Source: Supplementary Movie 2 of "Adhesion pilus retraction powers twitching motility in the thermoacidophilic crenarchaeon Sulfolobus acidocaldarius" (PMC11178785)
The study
The authors film live cells of this heat- and acid-loving archaeon on glass at high temperature (normal growth temperature 75 °C), compare strains lacking one or more kinds of type IV pilus, and label the cell surface to see pili in living cells.

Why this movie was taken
To watch cells and their pili together. The strain is ∆upsE∆arlJ, which lacks UV-inducible pili and archaella, so adhesion (Aap) pili are the only type IV pili it assembles. Exposed surface proteins are labelled non-specifically with Alexa Fluor 568 NHS-ester, which marks both cell bodies and pili. Contrast appears inverted: labelled material is dark on a light grey background. Cell bodies are the large dark round objects; Aap pili, where visible, are thin faint fibres. Single panel, instant structured illumination microscopy (iSIM), one frame every 0.5 s, printed clock 0.0 to 20.5 s. Scale bar 2 µm.

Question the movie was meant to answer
What do the pili and the cell bodies do over time, and is there any relation between the two?

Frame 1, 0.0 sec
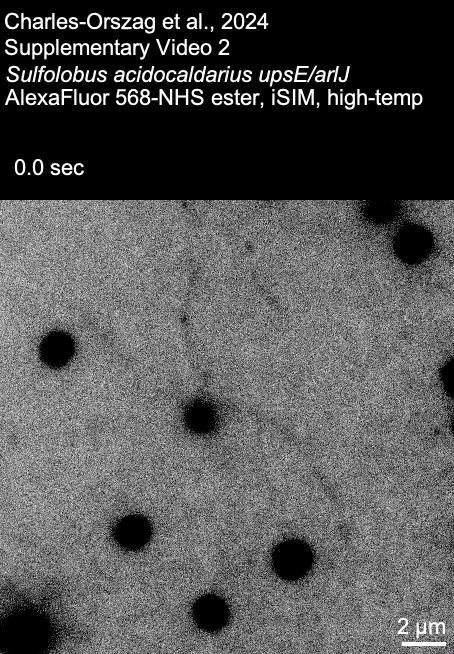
Sulfolobus acidocaldarius is a round archaeon enclosed by a protein S-layer, through which membrane-anchored machines assemble thin filaments. Without UpsE, the Ups pilus ATPase, and ArlJ, the archaellum's membrane platform protein, these cells can build neither UV-inducible pili nor the rotating swimming filament, so Aap pili are the type IV pili left. From other work, an ATPase (AapE) and a membrane platform (AapF) add pilin subunits at the fibre's base. Many bacteria reverse this with a retraction ATPase such as PilT, pulling themselves toward an anchored tip, but archaea have no recognised PilT homologue (PMC11178815). The movie therefore tests whether Aap pili change length, and whether cell bodies move when they do.

At the start, most cells are separate cocci about 1.5–2 µm across, their surface proteins heavily labelled by the NHS-ester. The central cell probably bears at least two long Aap pili: one faint fibre runs away from it past a small dark dot, and another arcs toward the lower-right neighbour, each several micrometres long. Their gentle curves suggest they are not pulled taut, and suit Aap pili, which bend readily, better than the straighter adhesive threads this species also makes (PMC11178815) and the dye could label too. Other cells show no clear pili, though fibres out of focus or too faint would be missed. One frame cannot show adhesion, retraction or movement.

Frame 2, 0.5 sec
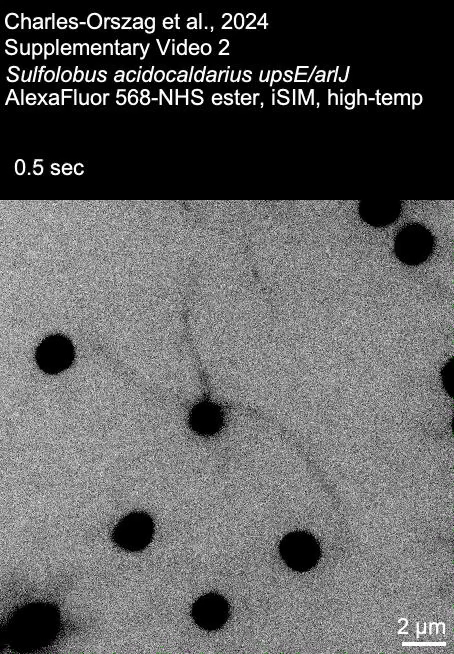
The cells are held to different degrees: over half a second the central cell shifts about 0.3 µm and its lower-right neighbour about 0.5 µm, while the bottom cell and the in-focus upper-right cell hardly move. Because these shifts differ in direction and size, they are not stage drift. Without archaella the cells cannot swim. A free coccus this size in hot water would be expected to diffuse roughly a micrometre in this time, so thermal jostling against adhesive tethers could explain the motion without any pilus pulling.

The central cell now shows its Aap pili more clearly. The upper fibre visibly meets the cell surface, and a third faint fibre reaches toward the left-hand cell, so it probably carries at least three pili, spread around its surface. Their sudden clarity more likely reflects fibres and cell settling into the focal plane than half a second of growth. All still curve gently, and no length change can be measured, so retraction remains undemonstrated.

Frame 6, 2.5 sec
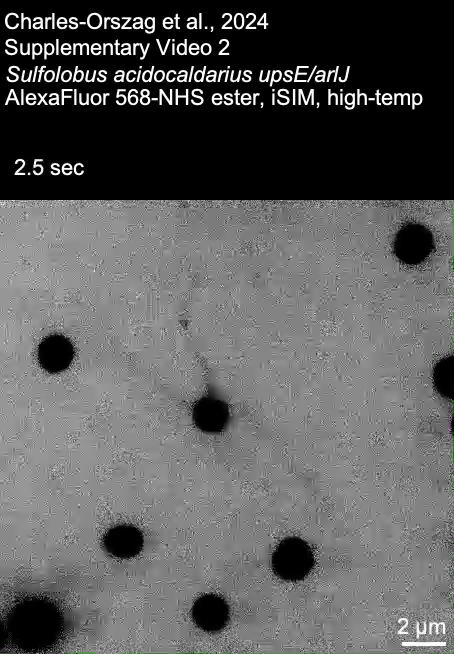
The central cell stays within about 0.1 µm of one place until 2.0 s, then shifts about 0.3 µm, so its Aap pili are probably acting as loose tethers rather than hauling it steadily. The left-hand pilus becomes distinct at 1.5–2.0 s, running from the cell surface almost to its neighbour, which confirms the third fibre. A dark spot on the upper pilus remains roughly 4 µm from the cell throughout, so that stretch has not measurably shortened. All three fibres look fainter at 2.5 s, but image compression blurs this frame, so this is not evidence of retraction.

The other cells move independently. The cell at the top edge leaves the field by 2.0 s while its neighbour stays put, and the lower-left cell creeps about 0.7 µm away from the central cell. The left cell looks elongated at 1.5–2.0 s, then round again, probably from rocking during exposure. Diffusion against unseen attachments could explain all this; pilus pulling remains possible but unshown.

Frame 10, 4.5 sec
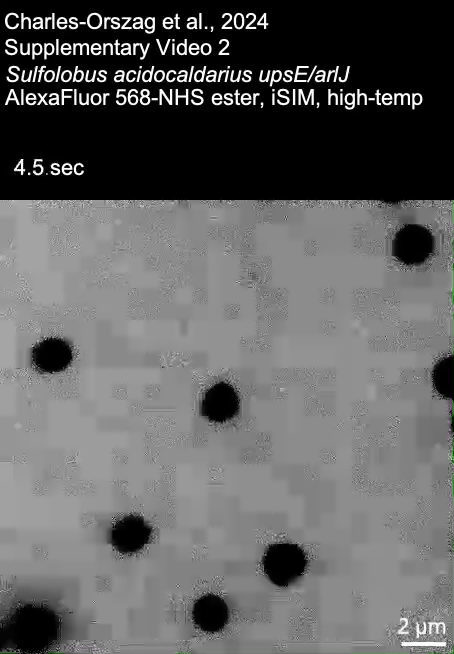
The central cell is now being displaced persistently rather than wandering, and its Aap pili lose their slack at the same time. It moves about 0.65 µm over 2 s, in steps of 0.1–0.3 µm that nearly all point up and right, continuing the shift seen just before; since 1.5 s it has gone about 1.0 µm on one heading, near 0.3 µm/s. At 3.0 s the lower-right pilus, earlier a wide arc, runs almost straight, and the upper pilus is straight to its dark spot, now about 4.2 µm from the cell centre and 4.0 µm by 4.5 s, down from 4.5 µm. Two pili shortening on either side of this heading could draw the cell between them. Slack tethers pushed sideways by gentle flow could also straighten, and no fibre lies along the path itself, so pulling is a guess.

The left-hand pilus can still be traced at 4.0 s, so it stays attached; compression hides the other fibres, leaving their length during the shift unknown.

The two lower flanking cells step out 0.4–0.7 µm at 3.5 s and swing back by 4.0 s, as loosely tethered bodies would, while the bottom and upper-right cells stay fixed. A cell reappears at the top edge, probably the one that left. Another fibre, seen at 3.0 s, joins no visible cell, so it may be shed or belong to a cell outside the field.

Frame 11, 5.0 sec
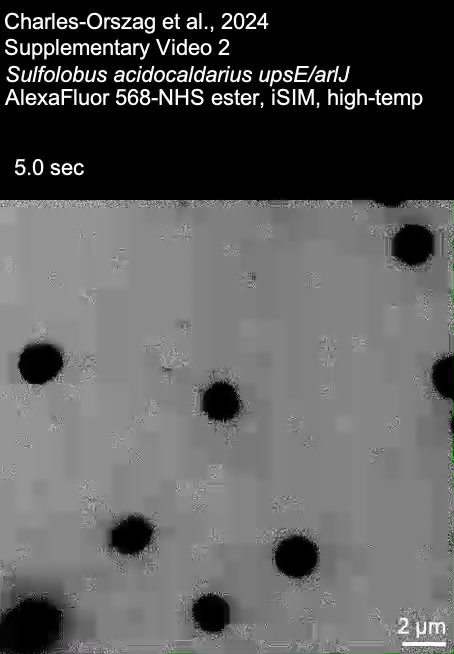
The cells again behave as bodies held with different slack. In half a second the left cell moves about 0.7 µm and the lower-right cell about 0.6 µm, while the central cell shifts less than 0.1 µm and the lower-left, bottom and upper-right cells barely move. Both steps are within what thermal diffusion could give a coccus this size in hot water, so neither needs a motor.

Their directions also argue against the central cell reeling in these neighbours. The left cell ends roughly 0.5 µm farther from the central cell, although one of that cell's Aap pili earlier reached toward it, and the lower-right cell moves mainly sideways, its distance almost unchanged. The pilus may therefore not join the two cells, or may have slack. Unseen pili pulling toward the glass elsewhere remain possible. Compression hides the fibres at this moment, so neither lengthening nor retraction can be matched to these steps.

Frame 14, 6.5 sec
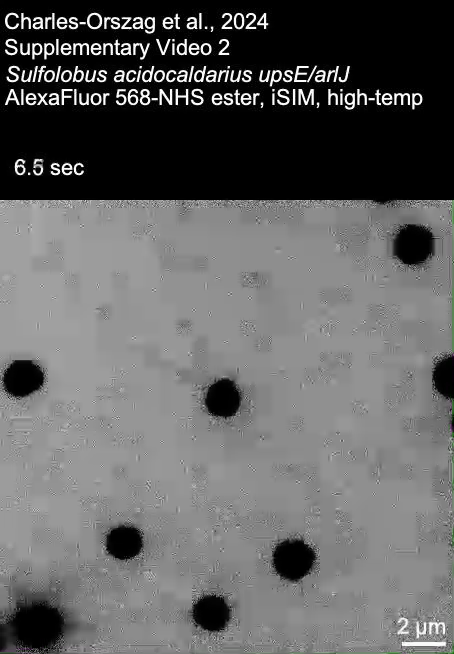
The left and lower-left cells behave as bodies on slack attachments, and both swing along the same up-right to down-left axis. Successive steps of about 0.1, 0.3 and 0.7 µm carry the left cell roughly 1 µm down and left, and an unseen Aap pilus anchored beyond it could be pulling, but so short a run on its usual axis also fits tethered swinging. The cell ends about 0.7 µm farther from the central cell, weakening the idea that the pilus between them is reeling it in. The lower-left cell jumps about 0.7 µm by 5.5 s along this axis and recovers over half of that by 6.0 s.

The central cell remains the better candidate for directed movement: its steady travel lasts until 5.5 s, about 1.15 µm in 4 s almost without deviation. It then slips back about 0.25 µm and regains 0.35 µm, so whatever moves it is not holding it rigidly. The spot on its upper pilus stays put, so it is probably stuck to the glass, and the cell has crept to within about 3.9 µm of it, from 4.5 µm at 1.5 s. That approach is what shortening of this pilus would produce, but compression hides the fibre itself, so it could equally have gone slack. The bottom and upper-right cells remain firmly held.

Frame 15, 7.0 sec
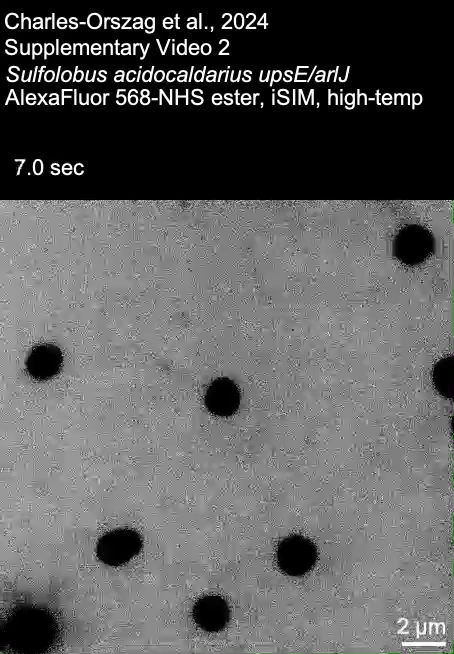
The left cell abruptly reverses, swinging about 1.2 µm up and toward the central cell and undoing its recent outward run. That weakens the idea of directed pulling: a distant anchored pilus reeling the cell in should have held it there, unless it let go. The return brings the cell about 0.8 µm closer to the central cell, so a connecting Aap pilus could be shortening. However, the path runs roughly 45° off the line between them, and the step, near 2.4 µm/s, outpaces typical bacterial pilus retraction (about 1 µm/s). Thermal diffusion, or recoil of a stretched tether, could produce it without a motor.

The lower-left cell shifts about 0.3 µm and looks elongated along its own direction of travel, probably from moving during exposure. The central, bottom and upper-right cells barely move. No fibre can be followed to the central cell, but the spot that marked its upper pilus is still in place, now about 3.8 µm from the cell. The cell has therefore kept the roughly 0.7 µm it gained toward that spot since 1.5 s, which leaves shortening of this pilus possible.

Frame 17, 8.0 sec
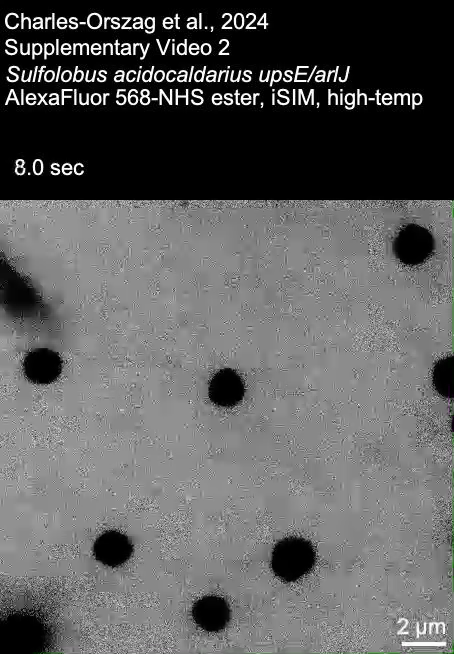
Surface attachment now stands out by contrast, because unattached bodies sweep past while the cocci near the glass stay put. At 7.5 s a faint out-of-focus streak roughly 7 µm long lies beyond the central cell, and at 8.0 s a dark one with a similar slant enters near the left cell. They are probably free cells, or one cell caught twice, smeared during exposure. This strain has no archaella, so flow in the hot medium is the likeliest driver. The attached cells share no common shift, so adhesion and slower flow near the glass probably shield them. The loosely held cells have been swinging roughly across the streaks' long axis, independently of one another, as tethered bodies trailing in a gentle flow might.

The central cell moves about 0.45 µm, mostly by 7.5 s and mostly upward. That brings it to about 3.5 µm from the spot on its upper pilus, roughly 1 µm nearer than at 1.5 s, after a net 1.7 µm of travel at almost 0.3 µm/s interrupted by one slip. Shortening of that pilus, along with another, would explain the approach, but sideways drift on slack pili is not excluded. The left cell's swing does not continue: it wanders 0.2–0.3 µm per step, giving no support for a shortening pilus between it and the central cell.

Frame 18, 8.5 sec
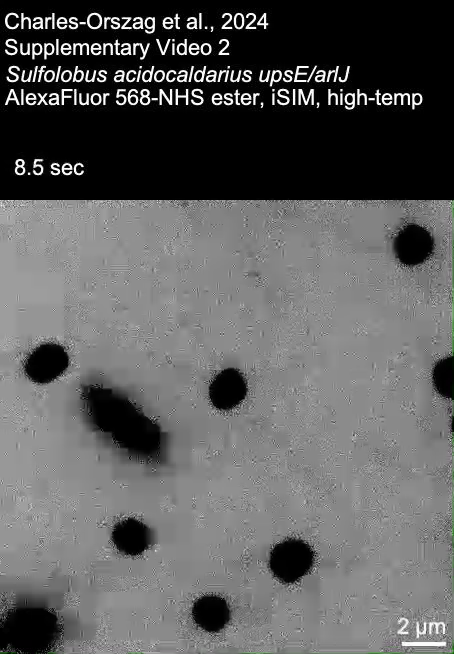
A free body now crosses the field, probably a cell carried by flow in the hot medium. The streak that entered by the left cell has travelled about 8 µm down and to the right, roughly 16 µm/s, far beyond diffusion or known pilus retraction. It is about 5 µm long and smeared roughly along its path, as expected for a coccus moving during exposure. Its heading makes the fainter streak at 7.5 s more likely a different cell than the same one seen twice.

The central, lower-right, bottom and upper-right cells shift by 0.1 µm or less, so adhesion holds them. The lower-left cell instead jumps about 1 µm up and right, across the flow, and ends about 0.9 µm closer to the central cell. A shortening Aap pilus could do this, but no fibre is visible, and the left and corner cells shift in a similar direction, so tethered diffusion or a local fluid disturbance remains plausible.

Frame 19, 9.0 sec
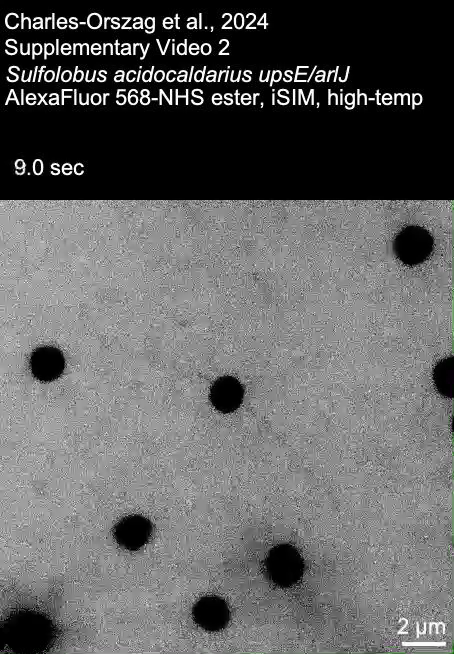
The central cell still holds fibres on opposite sides, and the one ahead now looks taut. Two Aap pili reappear faintly: a short stretch leaves its upper-left side toward the left cell, and a nearly straight fibre runs down and to the right for at least 4 µm from the surface, along the course of the pilus that arched there in the first seconds. Loss of the arch means slack has been taken up, by shortening or by the cell moving across; one frame cannot say which. The cell moves about 0.2 µm downward, ending its upward drift.

The free body has probably been carried on over the attached cells. The dark streak is gone from between the left and lower-left cells, and a diffuse, similarly slanted haze now surrounds the lower-right cell. If this is the same cell, it has gone about 10 µm in half a second, near 20 µm/s on almost its earlier heading, and has left the focal plane, which supports transport by flow above the glass.

The lower-right cell shifts only about 0.4 µm, across that path, so its attachment resists any drag. The lower-left cell keeps its recent jump, and the pair it forms with the central cell ends about 0.4 µm closer, a change too small to separate from tethered diffusion. The bottom and upper-right cells stay fixed.

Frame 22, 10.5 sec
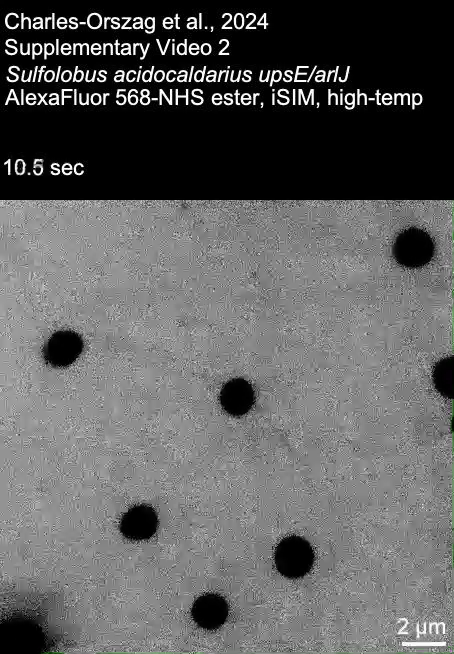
The central cell begins a steady run with one Aap pilus ahead of it and another behind, as expected if the leading fibre shortens against a trailing tether. Three similar steps of roughly 0.15–0.2 µm carry it about 0.5 µm right and slightly down, near 0.3 µm/s. The fibre on its lower-right side is straight, can be followed for about 4 µm from the surface, and points about 30° below the heading, so most of a pull along it would act forward. A short fibre on the upper-left side trails toward the left cell. The lateral jitter of earlier seconds has almost gone, which suggests the cell is held under tension. Length change is not measurable within this second and a half.

The spot that marked the upper pilus stays put while the cell backs away by about 0.4 µm, so that pilus is not reeling the cell in and has slackened, lengthened or let go.

The left, lower-left and lower-right cells also end 0.5–1 µm up and to the right, whereas the bottom and upper-right cells barely move, ruling out stage drift. They swing along their usual diagonal and the central cell does not follow it, so shared flow does not explain its run. The lower-left corner cell shifts the opposite way at the end.

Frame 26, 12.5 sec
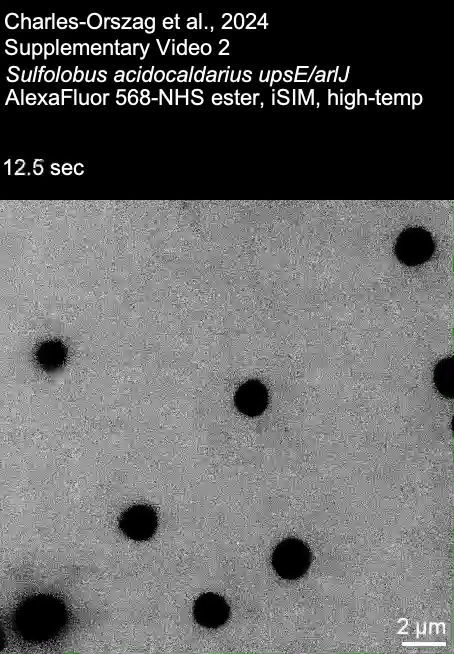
The central cell is now moving in a sustained, directed way, most simply explained by an Aap pilus anchored ahead of it and shortening from its base. Its rightward run continues in four more steps of about 0.15–0.2 µm, almost straight, adding roughly 0.65 µm at near 0.3 µm/s. Together with the preceding run that is about 1.1 µm in 3.5 s without a reversal. None of the loosely tethered neighbours has moved so straight for so long, so random jostling on a slack tether is an unlikely cause.

The lower-right fibre is still there at 11.0–12.0 s, straight and at the same angle, about 45° below horizontal, but only its first 2–3 µm stand out now, against about 4 µm a second earlier. That is what retraction would do, although the fibre is faint enough for fading to mimic it. A second, barely detectable line may leave the upper-right side; two fibres pulling either side of the path would give the observed heading between them, but this one is a guess. The spot that marked the upper pilus stays put while the cell moves away, so that pilus is not pulling.

The left cell drifts the opposite way and the lower-left cell swings about 0.5 µm out and back, further evidence against shared flow. The corner cell creeps about 1 µm up and right, slowing. The upper-right and bottom cells stay held.

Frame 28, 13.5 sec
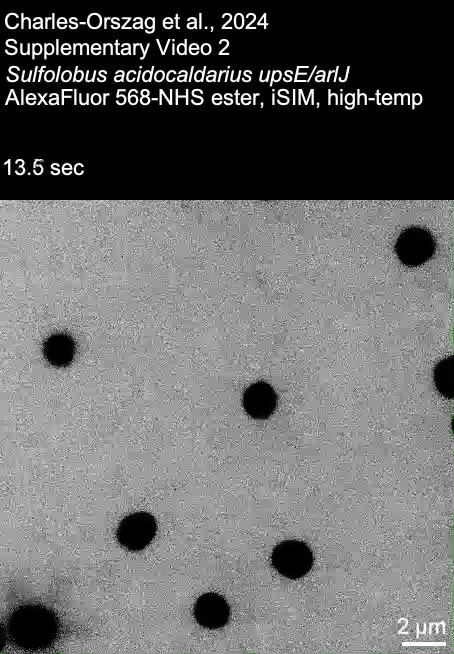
The central cell keeps travelling, and the Aap pilus ahead of it shows less length than before, which together strengthen the case for pulling. Two more steps of about 0.2 µm carry it 0.4 µm to the right and slightly down, making its run roughly 1.5 µm in 4.5 s without a reversal, at a nearly constant 0.3–0.4 µm/s. At 13.0 s the lower-right fibre is visible for about 2.5–3 µm from the surface, against about 4 µm at 9.0–10.5 s. It points about 35° below the cell's path, so shortening would pull the cell forward and down, and something else, perhaps a trailing tether or a second pilus, must offset the downward part. Its far end fades into noise and it is lost by 13.5 s, so the apparent shortening is suggestive rather than measured.

The corner cell slides back about 0.6 µm, as a tethered body would rather than one being pulled. The lower-right cell steps out roughly 0.4 µm and returns, as on a slack tether. The left cell also moves about 0.4 µm up and right, but along its usual swing axis, while the lower-left cell shifts downward and the bottom and upper-right cells stay held.

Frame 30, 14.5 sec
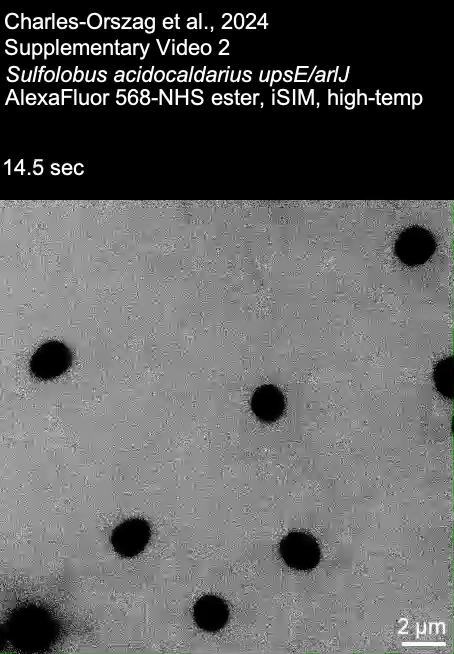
The central cell keeps its slow, one-way travel, as expected if an Aap pilus anchored ahead of it is shortening. Two more steps of about 0.2 µm carry it 0.4 µm right and slightly down, so the run is now close to 2 µm in 5.5 s at a nearly steady 0.4 µm/s. Shared flow is now less likely, because the left and lower-left cells move the opposite way, down and left by about 0.6 and 0.4 µm, while the bottom and upper-right cells stay held.

The lower-right cell moves about 0.5 µm up and right in two decreasing steps, ending roughly 0.5 µm closer to the central cell. The fibre seen earlier pointed into the space between them, so a connecting pilus could be shortening. But the lower-right cell's approach also fits the tethered wandering it showed before. No fibre can be followed here, so retraction remains inferred.

The left cell makes nearly all its move after 14.0 s and looks elongated, probably blurred by a sudden swing rather than pulled steadily.

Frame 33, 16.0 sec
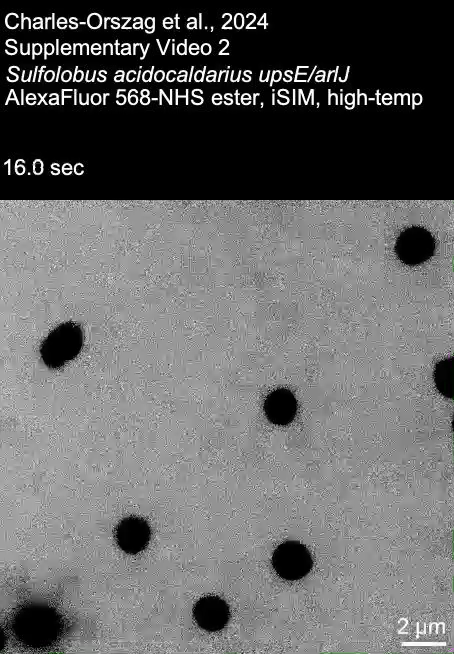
The central cell is still being carried one way, most simply by an Aap pilus that shortens at its base while its far end stays anchored. Three more steps of about 0.2 µm take it 0.6 µm right and slightly down, bringing the run to roughly 2.5 µm in 7 s at a steady 0.3–0.4 µm/s.

At 15.0 s the lower-right Aap pilus is visible again, reaching about 3 µm from the cell's surface. That is no shorter than at 13.0 s, as far as such a faint trace can be measured, but less than the 4 µm or more seen at 9.0–10.5 s. It has also swung steeper, from about 45° to more than 50° below horizontal, as a straight fibre would if its far end were fixed and the cell were passing it. The cell would then be nearing the anchor, as retraction requires, though another pilus or tether must keep it on its shallower path. By 15.5 s only a short trace remains, and fading cannot be told from retraction.

The lower-right cell swings back about 0.7 µm by 15.0 s, weakening the suggestion that a connecting pilus drew it closer. The left cell goes 0.7 µm outward, then reverses by over 1.5 µm, like a loosely tethered body; its elongation at 16.0 s is probably motion blur, not division, since it was round a second earlier.

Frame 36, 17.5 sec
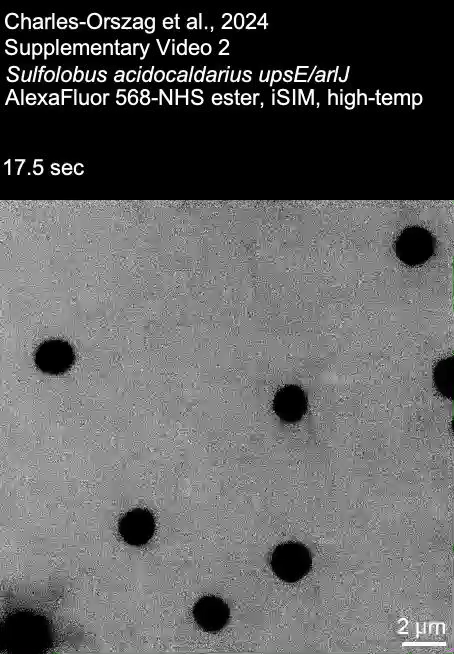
The central cell is still being drawn to the right, but the pull may be weakening or changing direction. Its steps shrink from about 0.2 to roughly 0.1 µm, and the last two bend upward, bringing the run to nearly 3 µm in 8.5 s. 

The lower-right Aap pilus can be traced for only about 1.5–2 µm from the surface at 16.5 s and about 1.5 µm at 17.5 s, less than half of what was visible at 9.0–10.5 s, and it now leaves the cell about 60° below horizontal. Loss of visible length over the same seconds in which the cell moved toward that side, with the fibre pivoting as if its far end were fixed, fits retraction. A separate fibre lying still on the glass remains visible throughout, so labelling has not simply disappeared, but the tip was never resolved and dimming cannot be excluded. The steep angle also means a pull on this fibre would now carry the cell mainly downward, so it cannot explain the final upward bend; release or a second fibre could.

The left cell moves about 0.9 µm up and right, then returns roughly 1.5 µm down and left within a second, again like a loosely tethered body. The lower-right cell makes a smaller out-and-back swing, while the bottom and upper-right cells stay held.

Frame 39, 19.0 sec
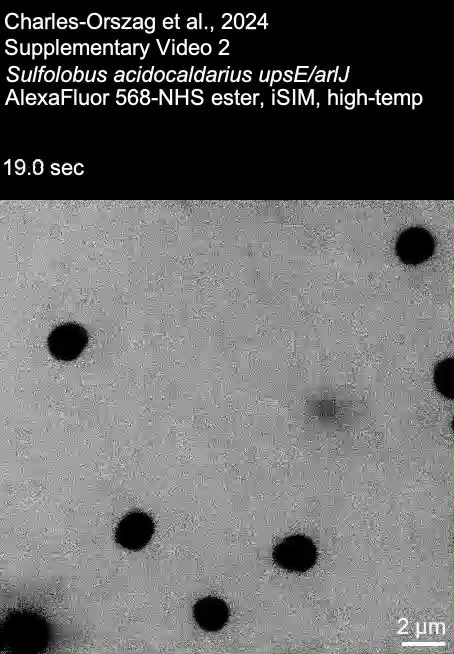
The central cell has probably come off the glass, ending its slow pull. It stalls between 17.5 and 18.0 s, supporting the idea that the pull was weakening. It then jumps about 1.1 µm right and slightly down by 18.5 s, its edge softening, and is only a faint blur about 0.7 µm farther on at 19.0 s. That loss of focus means it has moved out of the focal plane, probably upward, away from the glass.

The jump, near 2 µm/s, is about six times the earlier run's speed but keeps roughly its heading. One guess is that a trailing Aap pilus let go and a taut one ahead snapped the cell forward; alternatively, its last anchors failed and diffusion or flow took it. No fibre shows which.

The left cell also jumps about 1 µm up and right by 18.5 s, and the lower-right cell about 0.4 µm, so a fluid disturbance may have contributed. Both remain in focus, and the bottom and upper-right cells stay held.

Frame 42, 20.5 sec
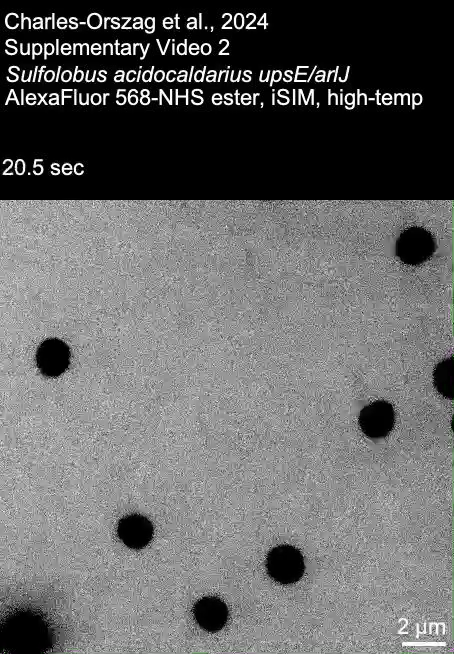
The central cell has probably been caught again by surface attachments after its brief release. The faint blur disappears, and by 19.5 s a sharp, in-focus coccus sits about 2.7 µm farther right, so my reading that release ended its travel was premature. Another cell landing there cannot be fully excluded, but the heading is close. More than 5 µm/s is well beyond the earlier run and more than diffusion would usually give, so flow or a taut Aap pilus snapping it forward is likelier than steady retraction; the free bodies seen earlier went more steeply downward and faster, so ordinary flow is not an obvious match. It then drifts back about 0.5 µm by 20.5 s, as on a new slack tether.

The left cell moves 1 µm down and left in three similar steps, while the lower-right cell flips about 0.6 µm between two positions, as if loosely tethered.

Overall, the central cell's slow, one-way run remains the best evidence for pilus-driven movement. During it the lower-right Aap pilus straightened, pivoted and lost more than half its visible length, as retraction toward a fixed end would predict. Its tip was too faint to follow continuously, so retraction is supported here but not measured.

